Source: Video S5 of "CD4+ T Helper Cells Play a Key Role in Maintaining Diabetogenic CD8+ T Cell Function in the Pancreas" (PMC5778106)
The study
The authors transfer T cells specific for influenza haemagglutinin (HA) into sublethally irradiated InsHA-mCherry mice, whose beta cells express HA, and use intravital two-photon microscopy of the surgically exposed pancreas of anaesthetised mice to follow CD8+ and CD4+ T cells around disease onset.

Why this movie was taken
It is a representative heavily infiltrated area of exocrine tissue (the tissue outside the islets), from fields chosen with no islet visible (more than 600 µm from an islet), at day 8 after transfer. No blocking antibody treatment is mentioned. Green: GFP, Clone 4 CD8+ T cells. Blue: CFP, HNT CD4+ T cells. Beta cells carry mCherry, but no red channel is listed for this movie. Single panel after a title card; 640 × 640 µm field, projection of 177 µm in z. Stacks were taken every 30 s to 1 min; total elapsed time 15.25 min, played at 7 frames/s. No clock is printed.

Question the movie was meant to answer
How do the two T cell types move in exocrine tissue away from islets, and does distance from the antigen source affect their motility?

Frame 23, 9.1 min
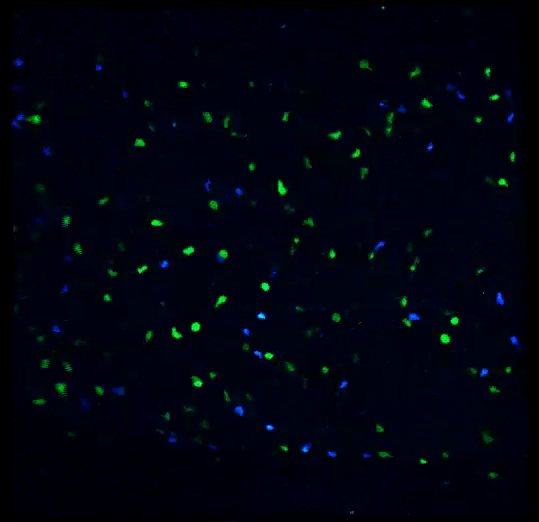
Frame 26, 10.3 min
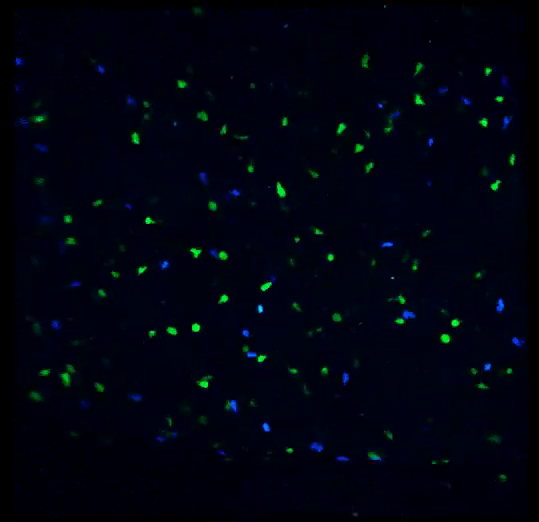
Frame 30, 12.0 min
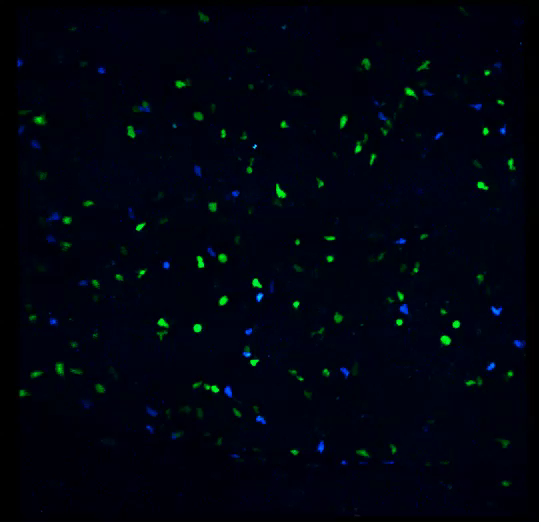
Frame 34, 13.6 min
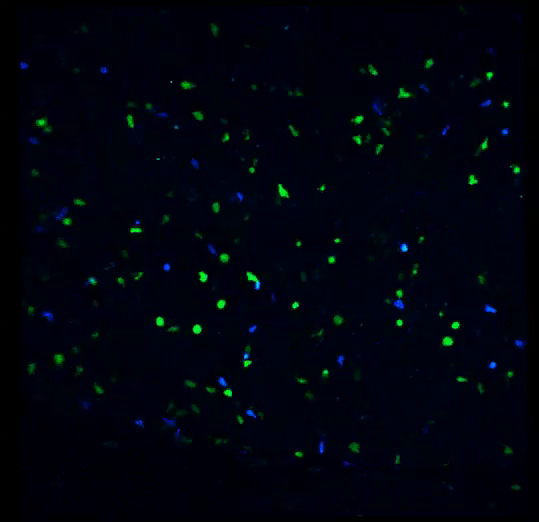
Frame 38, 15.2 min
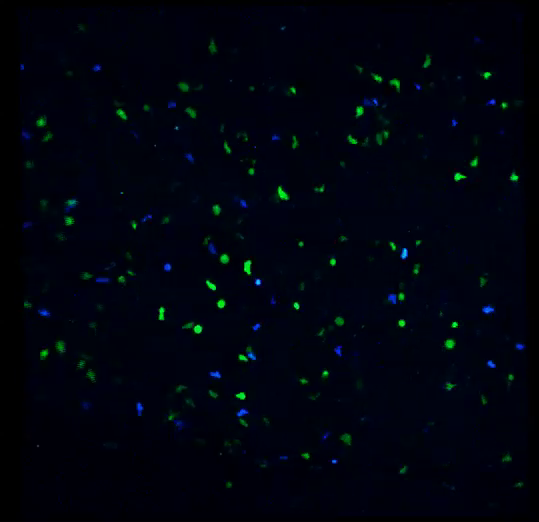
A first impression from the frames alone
A crawling CD4+ cell is captured into a CD8–CD4–CD8 trio that lasts to the end. Seen: a tapered, forking CD4+ cell crawls up to a dim CD8+ cell that has stayed in place since the first stack. It stops there from about 8.7 min, flattens, and stays beside it to 15.2 min. A brighter CD8+ cell stays on its other side, changing shape and shifting around it. Most other mixed encounters last a few stacks. Established knowledge: CD4+ and CD8+ T cells can meet on a shared antigen-presenting cell, which can relay CD4 help. Inference: an unlabelled phagocyte carrying antigen may hold this trio together far from any islet. Adhesion in a shared niche, or depth overlap, could look the same. This qualifies the notes' statement that no stable cluster forms.

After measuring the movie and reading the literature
Helper cell parks while one killer crawls past
In one three-cell meeting in inflamed mouse pancreas, a helper T cell slows and stops beside an already stationary killer T cell while a second killer cell, touching its other side in projection, keeps crawling at about its usual speed, so the lasting group is real on screen but capture of all three cells is not shown.

The question is whether three T cells, away from any visible islet, were held together: a CD4 helper between two CD8 cells. The tests that would decide it, z-planes and an APC or signalling reporter, cannot be run on this movie.

The scene is real, once. The CD4 cell crawls at about 9 µm/min by step speed, slows near frame 22, and settles against a dim CD8 cell that had hardly moved since the first stack. From frame 24 to the last frame both CD8 cells lie within about 2.5 µm of it in projection. Among 48 CD4 tracks no other trio lasts more than three stacks. The supplied clock includes title frames; by the rule of Video S1's printed clock the trio lasts about 7.9 min, to the end of the movie.

What changes on measurement is the role of the bright CD8 cell. It does not stop: net speed 4.6 µm/min before, 5.1 in the first half of the encounter, 3.4 at the end. Its "shifting around" is passage from the right of the CD4 cell, beneath it, to its left; centres move apart in the last three frames, though they are still adjacent. So one of three cells, the CD4, changes behaviour.

CD4 arrest is common here. Fourteen of 40 CD4 tracks stay within 6 µm for at least 5 min, and eight of ten moving-to-arrest events happen with no CD8 touching. CD4 cells touching CD8 cells are not slower. A CD8 neighbour is therefore not needed for arrest.

Some measurements go against a simple coincidence. Shifting CD4 against CD8 tracks gives so long a trio in under 1% of trials, pairs of 15 stacks or more are somewhat over-represented (3 against 0.89, P 0.06), and the bright cell's path bends most while it rounds the CD4 cell. The case was picked after viewing, so these values are optimistic. The other movies give no clear repeat in four panels, though the best trio in the mild S3 panel is 4.3 min (P 0.047); S6 is sampled too coarsely to test MHC II blockade.

An unlabelled antigen-presenting cell remains possible. The source paper counts static CD4/APC/CD8 contacts in this tissue and shows MHC II-dependent CD4 arrest; spleen imaging has recorded longer complexes, with CD8 cells rolling over DCs while bound.

I conclude, at about 55%, that a CD4 cell parked by a stationary CD8 cell while another CD8 cell crept by. It is one live example compatible with contacts the authors counted in fixed tissue.

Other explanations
1. Unlabelled APC holding the trio (about 20%). Needs an APC channel and z: unavailable. For: static CD4/APC/CD8 contacts in this tissue (27% of HNT, 9% of Clone 4); CD4 arrest; duration beyond random overlap. Against: bright CD8 does not arrest, though a CD8 can roll over a DC while bound, as in spleen; no clear repeat.
2. Direct CD8-CD4 adhesion (about 12%). Needs z: unavailable. For: the bright CD8 stays within 2.3 µm while its bearing turns about 160 degrees, and its path is least straight (0.65) in frames 30-38; both drift left in frames 22-30; long direct pairs are published. Against: its speed is little changed; pairs >=10 stacks are at chance (4 against 3.4 expected).
3. Depth overlap without contact (about 11%). For: 177 µm projection, one CD8 much dimmer. Against: shift tests make long overlap rare, but they cannot measure depth.
4. Drift, splice or colour artefact (<2%). Against: checks.

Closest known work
Nearest: PMC5778106 (source, opened): same cells and tissue, static three-cell contacts with stained APCs; no time course. PMC5501581 (opened, passages): live spleen imaging of CD4/CD8/DC complexes and direct CD4-CD8 contacts of about 28-30 min, including a motile CD4 recruited to a DC-bound CD8; same arrangement and longer, but spleen, naive CD4 and labelled DC. PMC10858872 (opened, passages): effector CD4 and CD8 cells cluster with type-1 DCs in liver; other organ, larger clusters. PMC3009738 (opened, passages): two-photon pancreas imaging with nearly immobile CD11c cells in exocrine tissue; candidate anchors, no CD4/CD8 trio. PMC12759086 (opened, passages): MHC II-positive T cell niches in skin. PMC6365440 (abstract only): CD11c cells and T cell trafficking to islets. Left as new: only the time course of one such meeting in exocrine pancreas.

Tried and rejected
CD8 contact generally slows CD4 cells: not supported. Long CD4-CD8 pairs exceed chance: not at >=10 stacks (4 against 3.4), suggestive only at >=15 (3 against 0.89, P 0.06). MHC II blockade abolishes trios: not testable, as the isotype panel also has none >=4.5 min and sampling is coarse. Drift or splicing makes the trio: rejected. The 3 µm/min arrest cut-off was not relied on, because even the stationary dim cell shows 3.5 µm/min apparent step speed from centroid noise; net displacement was used. Checks use no further drift correction, a check does; conclusions agree.

